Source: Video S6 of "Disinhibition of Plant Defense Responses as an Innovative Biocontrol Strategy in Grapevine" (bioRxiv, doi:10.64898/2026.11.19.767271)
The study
The authors test whether sodium butyrate (NaBut, a histone deacetylase inhibitor) changes how well Belvine, a commercial yeast-extract plant defence inducer, protects grapevine against disease, including downy mildew caused by the oomycete Plasmopara viticola.

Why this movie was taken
It belongs to a set checking for direct effects of the treatments on the pathogen, with no plant present. Sporangia from infected grapevine leaves were left in water for 1-2 h to release zoospores, then treatment was added. Here it is 1 mM NaBut plus 0.75 g/L Belvine; the other videos show water, NaBut alone (0.1-10 mM) or Belvine alone (0.75 or 3.25 g/L). Two minutes after treatment, 20 µL was loaded into a Malassez counting chamber, whose grid forms the bright lines. Single panel, low-magnification light microscopy, no fluorescent marker. Recordings are described as 1 min long; this file has 114 frames, with no printed clock or scale bar, so the frame interval is unsure. Nothing in the frames labels individual bodies.

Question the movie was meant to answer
How much do the zoospores move under this treatment, scored as the number entering a grid square per minute?

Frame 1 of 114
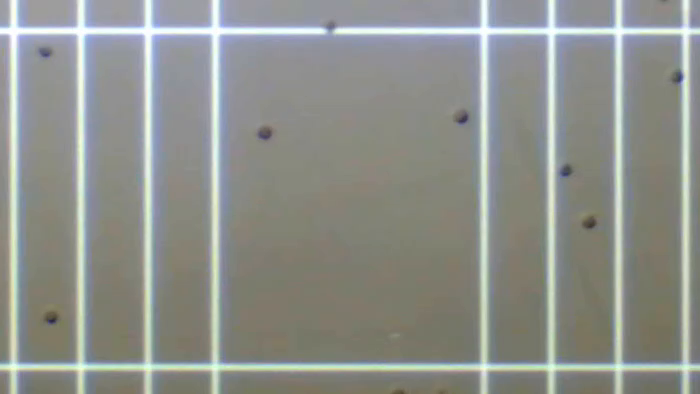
The system is the infective stage of *Plasmopara viticola*. In water, its sporangia release wall-less zoospores, each driven by two unlike flagella: a hairy one that pulls and a smooth one. On a leaf, zoospores swim to stomata, shed or retract their flagella, build a wall as cysts and send germ tubes through the pore. Swimming spends stored reserves, and the naked membrane leaves the cell exposed to its medium. The test, with no plant present, is whether 1 mM NaBut plus Belvine directly reduces that swimming, through flagellar arrest, early encystment or lysis. Flagellar effects within minutes would probably not need histone acetylation to change gene expression.

At this moment the suspension is sparse: about eight compact, dark, rounded bodies lie scattered singly, with a few more cut by the edges. If the grid has standard Malassez spacing, they are roughly 10 µm across, which fits zoospores or cysts better than typical larger, lemon-shaped sporangia, though small or emptied sporangia remain possible. They look intact, without obvious clumping or bursting. Flagella are not resolved, and one frame cannot separate swimmers from settled cysts. Two bodies lie clearly inside the central rectangle, giving a baseline for later entries.

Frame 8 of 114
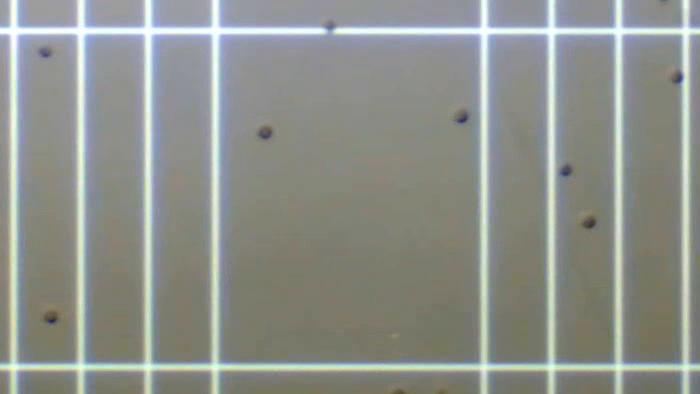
None of the bodies is swimming: each *Plasmopara* body holds its place against the grid, none enters the central rectangle, and the two already inside stay put. Oomycete zoospores commonly swim at around 100 µm/s or more. If these frames span the reported minute, this interval is nearly 4 s, enough for a swimmer to cross the rectangle. Even at ordinary video rate it would shift by a body width or more.

The bodies also do not rock, turn or drift together, so there is no sign of flagella jerking a tethered cell or of flow carrying loose ones. They have probably settled on the chamber floor as immobilised zoospores or cysts. Their outlines stay compact, with no swelling or bursting, so nothing lyses in view, although dead cells could also keep their shape. This fits a treatment that stops swimming, but cysts formed during the 1-2 h release would look the same; the water control must separate these.

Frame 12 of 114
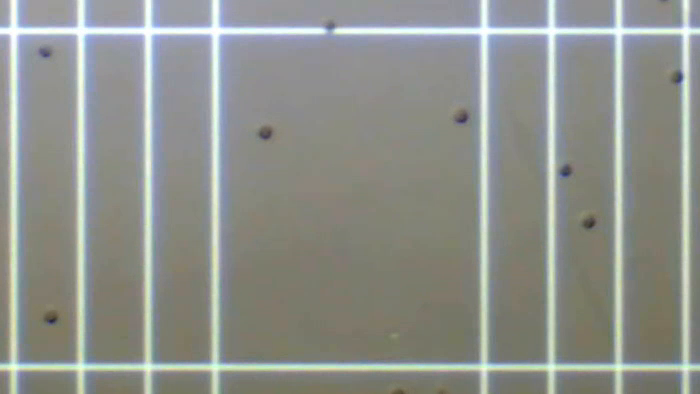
The *Plasmopara* bodies remain immobile: over these four frame steps each keeps its place and its compact outline, and no swimmer crosses the field, so the count of entries into the central rectangle stays at zero. Because every successive frame shows the same arrangement, the cells are not making brief swims or turns and then returning to rest, unless such movements fall between frames.

The cells were therefore already still in the first frame and stay so, which doesn't identify the cause. Stillness alone doesn't show that they are glued down by cyst adhesive, since bodies near 10 µm barely jitter by Brownian motion and could simply be resting on the floor. No germ tube appears, which is unsurprising because oomycete cysts generally need much longer than this to germinate. A Malassez chamber is about 200 µm deep, but swimmers above the focal plane are not simply lost: in the companion recordings many show as soft dark blurs, and no such blur passes here. Only cells very far out of focus could escape notice.

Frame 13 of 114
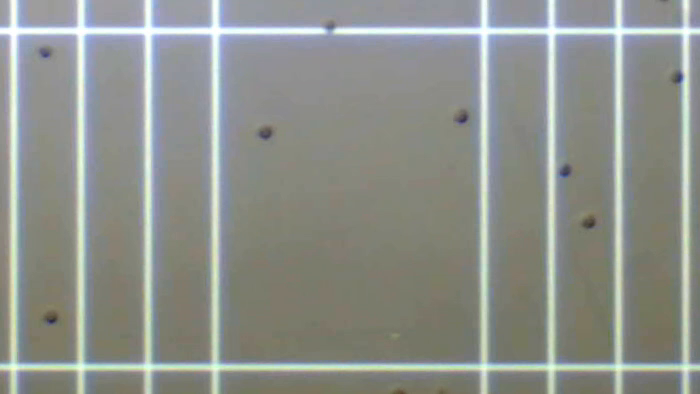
The *Plasmopara* bodies did not visibly change over this single frame step: all keep their places and compact outlines, and none swims into the central rectangle, so the entry count stays at zero. The faint mottling in the open part of the rectangle is no more than image noise and does not mark a passing zoospore.

Every body in view is equally still, with no mix of swimmers and stopped cells, so whatever ended motility had probably acted on all of them before recording began. Rapid flagellar failure or encystment after treatment, and encystment before it, all remain possible.

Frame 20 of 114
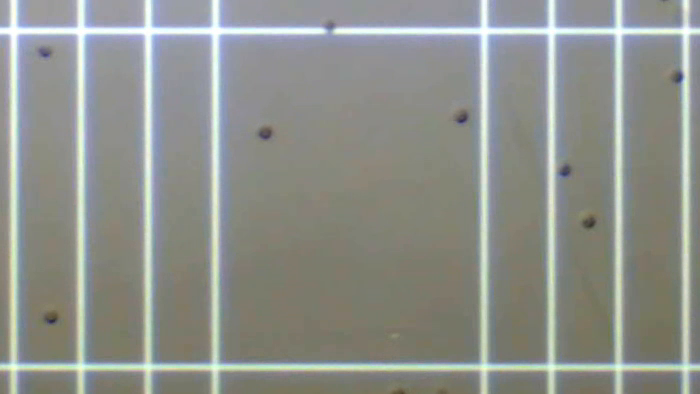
The dark *Plasmopara* bodies stay at rest. Each holds its place beside the grid lines to within about a micrometre, none resumes swimming, and none enters the central rectangle, so the count is still zero, about 10 s in if the file spans the reported minute. One small change begins near the upper edge: a faint shading emerges beside the far right-hand grid line, too pale and too gradual to be a swimmer. It is probably a pale body drifting out from the line or coming slowly into focus.

The dark cells' steady, compact outlines bear slightly on their state. In other oomycetes, a wall-less zoospore in dilute water takes up water continually and pumps it out with a contractile vacuole, until a cyst wall can resist the swelling. Cells that had lost both pump and wall would probably swell or burst over minutes. The absence of swelling therefore leans weakly toward walled cysts, or stopped zoospores still regulating their water. But this stretch is short and small volume changes would not be resolved, so failing cells are not excluded.

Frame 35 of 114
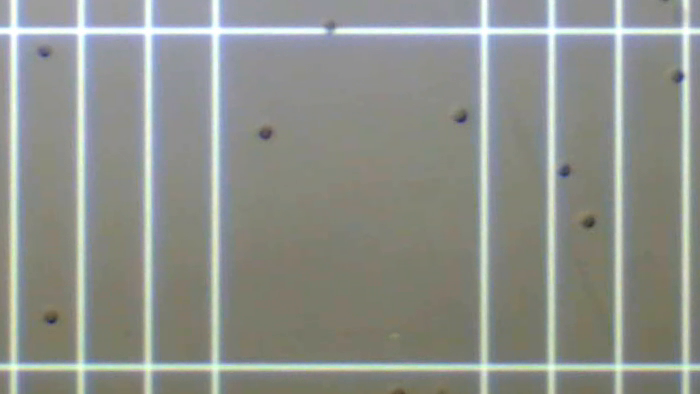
The dark *Plasmopara* bodies remain at rest, about 18 s in if the file spans the reported minute: none swims off, swells or bursts, nothing enters the central rectangle, and the entry count stays at zero. The pale shading by the far right-hand grid line strengthens slowly, as a passive body would if it drifted clear of the line or came into focus. The sub-micrometre offsets of other bodies are likewise far below swimming.

As for cause, companion recordings narrow the options. Zoospores swim actively in water after the same release and mixing steps, so pipetting or ageing alone is an unlikely explanation. They also swim in NaBut alone from 0.1 to 10 mM, so acidification of the cytoplasm by 1 mM butyrate, or any other action of butyrate on its own, probably does not stop them. That points to Belvine, or to the two together. Its yeast extract could supply amino acids and ions, which can trigger encystment in some oomycetes, or formulation components that act on membranes; this movie cannot tell which.

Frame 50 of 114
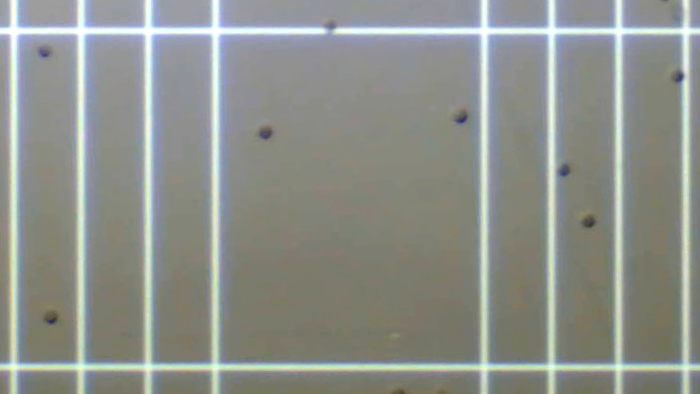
The dark *Plasmopara* bodies did not visibly change. Each keeps its place and compact outline, and none enters the central rectangle, so the count is still zero at about 26 s, if the file spans the reported minute. The pale body by the far right-hand grid line becomes more distinct over these frames, still without any movement on the scale of swimming.

No stopped cell restarts, so a brief pause in flagellar beating is becoming a less likely explanation. Cells that have shed or retracted their flagella could not simply swim off again, whereas a poisoned or energy-starved zoospore might keep its flagella and recover once the agent was removed. This movie has no washout, so it cannot tell lasting loss of motility from inhibition that persists only while the treatment is present.

The zero count also depends on the supply of swimmers. No body in view visibly opens or releases zoospores, so nothing replenishes the field here. The count therefore reports an absence of swimming, not how many zoospores the treatment stopped.

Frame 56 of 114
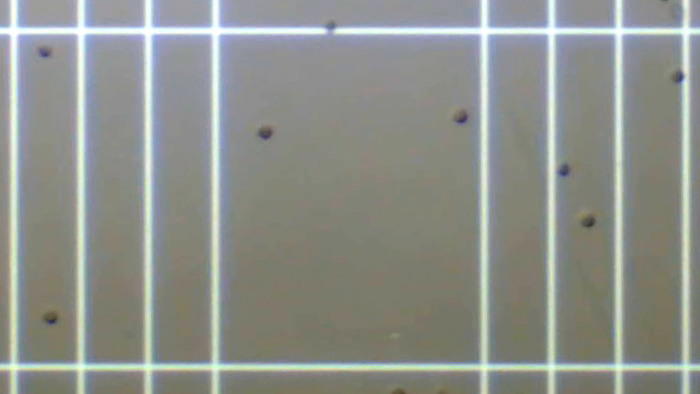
The *Plasmopara* bodies did not visibly change. Every one stays at rest through each successive frame, none enters the central rectangle, and the entry count is still zero about halfway through the recording.

For the pathogen, the consequence depends on what this stillness means. *P. viticola* normally relies on swimming to reach stomata, so zoospores that stop or encyst elsewhere on a leaf would probably infect poorly even if alive. Loss of motility alone could therefore contribute to protection without killing the cells. The intact bodies here show neither viability nor death: a living cyst could still germinate later, and a dead cell could keep its outline. A viability stain or a germination and infection test would be needed to separate these, and with no plant present the movie says nothing about induced grapevine defences.

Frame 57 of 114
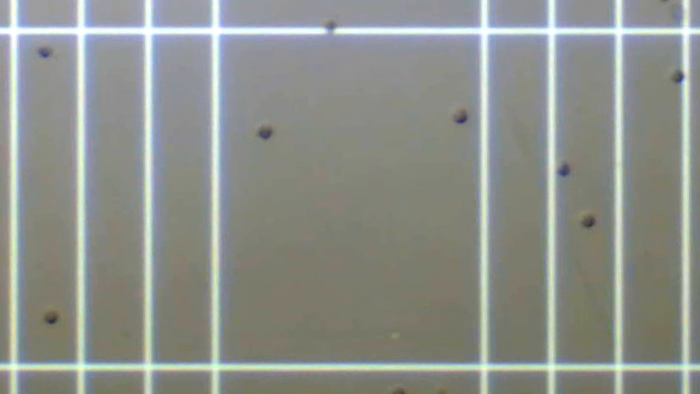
The *Plasmopara* bodies did not visibly change over this single frame step: all stay at rest, the dark ones with compact outlines, none swims into the central rectangle, and the entry count remains zero. A small pale speck near the rectangle's lower border also keeps its place. It is much smaller and fainter than the bodies and does not travel, so it is probably debris or a chamber mark and shouldn't be scored as a zoospore entering.

So short a step adds almost nothing about the cause. It is consistent with cells that had lost motility before recording began, but still cannot separate encystment from flagellar failure or death.

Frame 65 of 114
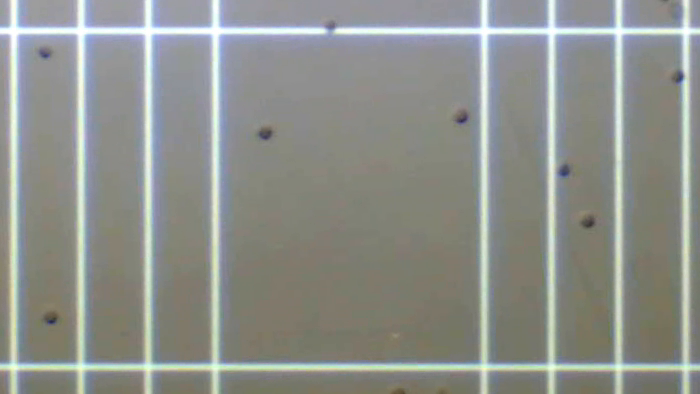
The dark *Plasmopara* bodies did not visibly change. Each stays at rest with a compact outline through these frames, none enters the central rectangle, and the count is still zero at about 34 s, if the file spans the reported minute. The pale body near the upper edge now shows a ring-like outline with a clear middle, unlike the dark cells. It could be an emptied sporangium, a cell that lost its contents earlier, or an intact body out of focus; nothing is seen leaving it.

The treatment would probably do little to protect a wall-less cell osmotically: 1 mM sodium butyrate adds only about 2 mOsm, and 0.75 g/L of yeast extract probably adds only a few more, so water should still tend to enter. In other work, ionophores stopped *P. viticola* zoospores and most then burst within minutes [PMC5114239]. No dark body here swells or bursts, which weakly favours walled cysts or stopped zoospores that still regulate their water, though slower or earlier swelling would be missed. Because zoospores swim in the recordings of NaBut alone, Belvine or the combination is the likelier cause.

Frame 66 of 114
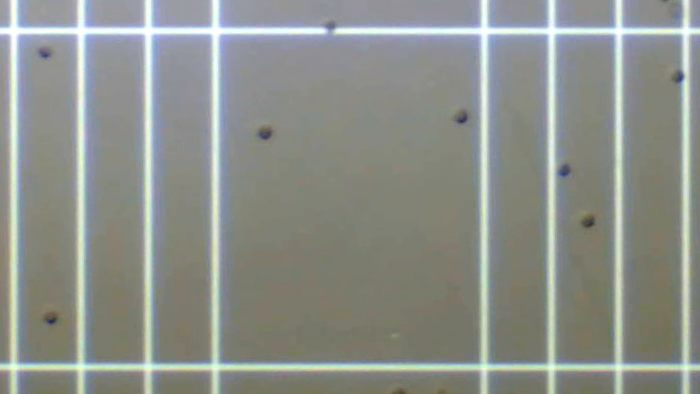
The *Plasmopara* bodies did not visibly change over this single step: all stay at rest, none enters the central rectangle, and the count remains zero. The small pale speck near the lower border only softens slightly in place, no more than image flicker, so it gives no sign of a cell moving or discharging its contents.

In the water recording, swimmers advance about 11 µm per frame, roughly a body width. Even one slowed tenfold would shift about 1 µm per frame and accumulate a clear track, whereas the dark bodies here have crept little more than 1 µm in all since the start. The cells therefore show neither normal nor markedly slowed swimming. That fits complete loss of propulsion better than partial weakening, but weak flagellar beating that doesn't move the body would remain unseen. If *P. viticola* swims near the roughly 110 µm/s used for *P. infestans* [PMC11554144], and the files share a frame rate, frames are about 0.1 s apart and the times given earlier are upper limits.

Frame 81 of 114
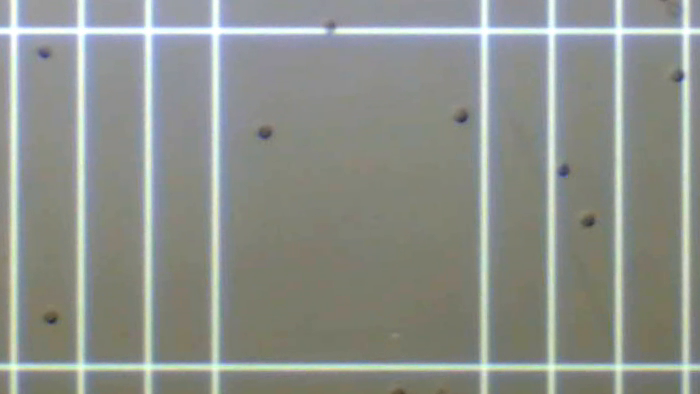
The dark *Plasmopara* bodies show no swimming. Each stays at rest with a compact outline, none enters the central rectangle, and the count is still zero. The ring-like pale body near the upper edge grows clearer and edges slightly away from the right-hand grid line, a micrometre or so at most over fifteen frames, where a swimmer in water covers more than 100 µm. Weak flow or settling would be enough to move it so little.

This lengthening record tests more cells than the eight or so in view. At the pace seen in the water recording, a swimmer would cross this roughly half-millimetre field in about fifty frames, so those nearby have had chances to pass through. In water and in NaBut alone, several moving cells are typically in view in any frame; here there are none. Active zoospores are therefore rare around this field too. The result supports a nearly complete absence of swimming under this treatment, but still does not show whether the cells encysted, lost flagellar function or died.

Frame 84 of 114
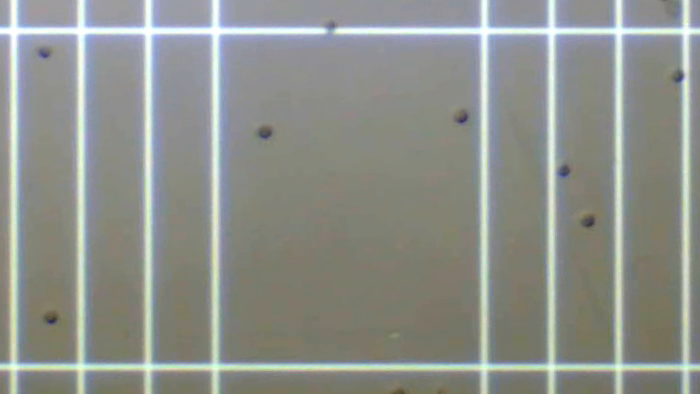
The dark *Plasmopara* bodies did not visibly change over these three frame steps: each stays at rest with a compact outline, none enters the central rectangle, and the count is still zero. The pale speck near the lower border only flickers in place.

The bodies and the ruled lines are in similar focus, which supports cells resting on or near the chamber floor. A non-swimming cell of about 10 µm, slightly denser than water, would probably sink a few micrometres per second and cross the roughly 200 µm depth in one to two minutes. No dark cell has sunk into view so far. The one body that has come slowly into view, the pale ring near the upper edge, might be a light, emptied case still settling or drifting. Most cells had therefore probably stopped swimming and settled before recording began, although the sample is sparse and both the delay after loading and the frame interval are uncertain. That fits early loss of motility, but does not separate encystment from flagellar failure or death.

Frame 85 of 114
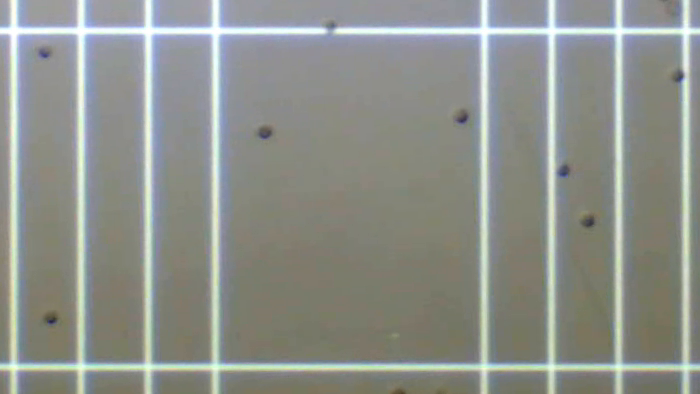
The *Plasmopara* bodies did not visibly change over this single frame step. Each stays at rest, the dark ones with the same compact outline, no swimmer enters the central rectangle, and the count remains zero. The open water between the two bodies in that rectangle shows only shifting image noise, with no body passing through or sinking into view, and the pale speck near the lower border stays put.

So brief an interval adds only one more sample of the same state: cells without propulsion, probably resting on the chamber floor. It neither strengthens nor weakens the choice between walled cysts, zoospores with failed flagella and dead cells that have kept their shape.

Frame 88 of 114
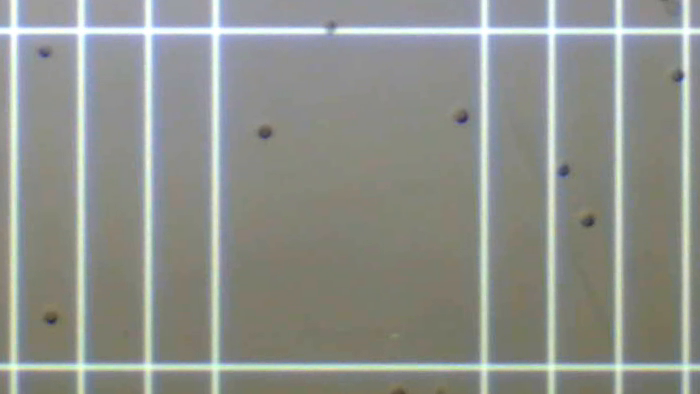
The *Plasmopara* bodies did not visibly change over these three frame steps. All stay at rest, the dark ones with compact outlines, none enters the central rectangle, and the count is still zero.

The cells show uniform stillness, but their small number limits what it proves. If the eight or so bodies were a random sample, finding none motile would still allow up to roughly 30% swimmers in the suspension. They are probably not random either, because stopped cells collect on the chamber floor while swimmers stay dispersed through the depth. The lack of anything crossing the field is therefore the more useful evidence that swimmers are scarce, and it too depends on how many zoospores were loaded. The companion recordings hold broadly similar numbers of bodies per field, mostly swimming, so a sparse load alone is an unlikely reason for the zero. Cause and viability remain unresolved.

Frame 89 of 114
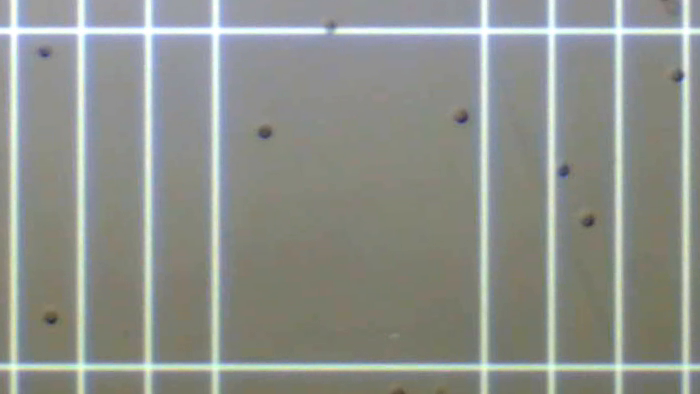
The *Plasmopara* bodies did not visibly change over this single frame step. All stay at rest, the dark ones with compact outlines, no swimmer crosses the field, and the count of entries into the central rectangle remains zero. The open water below the left-hand body in that rectangle shows only shifting image noise, so no zoospore passes through and no discharged cell contents appear there.

This is one more sample of cells without propulsion and does not help separate walled cysts from zoospores with failed flagella or dead cells that have kept their shape.

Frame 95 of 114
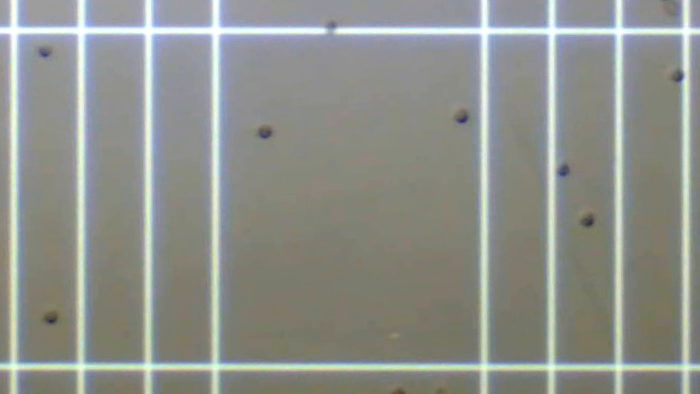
The *Plasmopara* bodies did not visibly change. All stay at rest through these six frame steps, the dark ones with compact outlines and the pale one ring-like. None swims into the central rectangle, and the count is still zero. The open water beside the rectangle's left border shows only image noise.

With most of the recording gone, the treatment is heading for the lowest possible score. A zero is a floor: zoospores that have just lost flagellar beating, walled cysts and dead cells all score the same. NaBut alone does not reach that floor, since its recordings show swimmers even at 10 mM. If Belvine alone at this dose also gave zero, though, the count could not show whether adding NaBut acts more strongly on the pathogen. Separating them would probably need lower doses, earlier time points that catch swimmers stopping, or a test of whether the cells can still germinate.

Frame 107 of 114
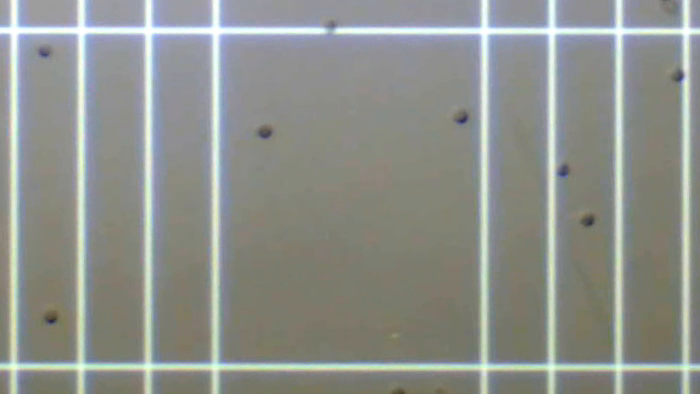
The dark *Plasmopara* bodies did not visibly change. Each stays at rest through this interval, none swims into the central rectangle, and the count is still zero. The suspension is therefore finishing without swimming, with no sign of recovery.

The ring-like body at the upper edge, near the right-hand grid lines, has stopped gaining contrast and barely moves over these frames. At about 12 µm across it is a little wider than the dark cells and clear in the middle. It could be an emptied sporangium left after zoospore release, a cell that lost its contents before recording, or a body out of focus. Similar pale rings lie among swimming zoospores in recordings of NaBut alone, so such a body need not mean damage by this treatment, and an emptied sporangium is the favoured guess. It does not show lysis in progress, while the other bodies keep their dark outlines.

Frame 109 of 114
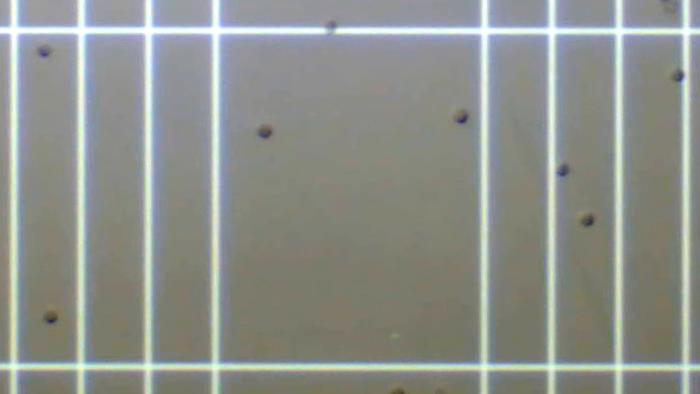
The *Plasmopara* bodies did not visibly change over these two frame steps. All stay at rest, no swimmer crosses the field, and the count of entries into the central rectangle is still zero at about 57 s, if the file spans the reported minute. The open water in the lower left of that rectangle holds only image noise, so no zoospore passes through it.

The paler body at the upper edge looks less clearly ring-like now, but this is no more than compression flicker. It does not show a cell emptying or refilling, and its outline is too unreliable to choose between an empty sporangium, a damaged cell and a body out of focus. The interval is one more sample of cells without propulsion, and leaves encystment, flagellar failure and death equally open.

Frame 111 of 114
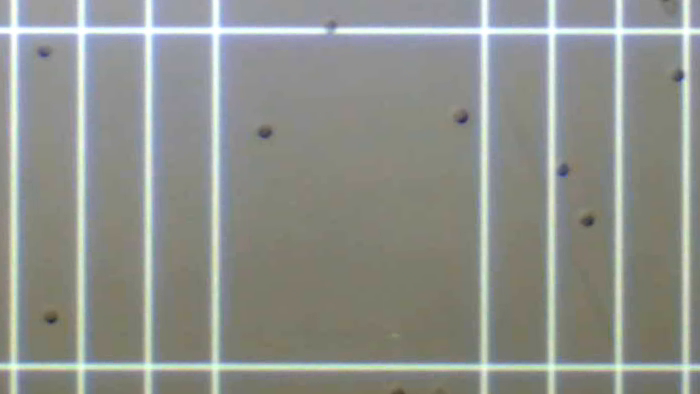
The *Plasmopara* bodies did not visibly change over these two frame steps. All stay at rest, including the two inside the central rectangle, which were there from the start and so don't count as entries. No swimmer crosses the field, and the score is still zero. The left-hand body in the rectangle keeps its dark, rounded outline, and the water around it holds only image noise, with no sign of leaking contents or a germ tube.

With only three frames left, the answer for this field is essentially settled: no zoospore swimming is detected in the presence of NaBut plus Belvine. The water recording, with a similar number of bodies in view, is full of swimmers, so the treatment is the likely reason, provided the preparations were of similar age. Encystment, flagellar failure and death remain open.

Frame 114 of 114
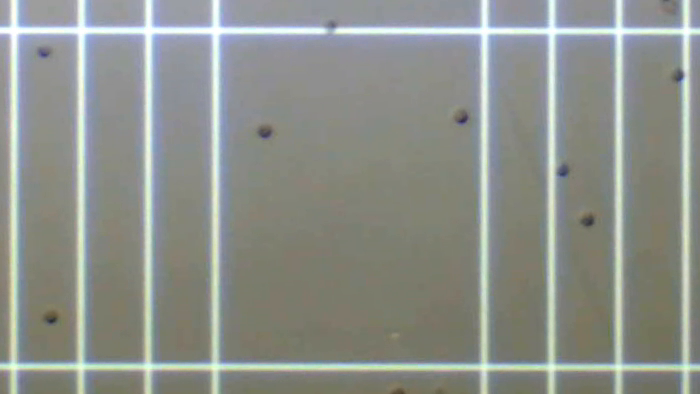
The *Plasmopara* bodies did not visibly change over these last three frame steps. All stay at rest and no swimmer crosses the field, so the recording ends with no entries into the central rectangle. The paler body at the upper edge looks ring-like again, but this varies between neighbouring frames and shows no cell emptying.

The movie's answer is that no zoospore swimming is detected in this field with NaBut plus Belvine, and the cells were already still when recording began. Because zoospores swim in the water recording, a direct effect on the pathogen is likely, so protection on leaves could not be credited to induced plant defence alone. They also swim in NaBut alone at 1 mM and even 10 mM, which points to Belvine, or to the combination, as the active part; only Belvine alone at the same dose can separate those. Encystment, flagellar failure and death remain open. An effect within minutes would probably act on membranes, ions or energy supply rather than through histone acetylation.

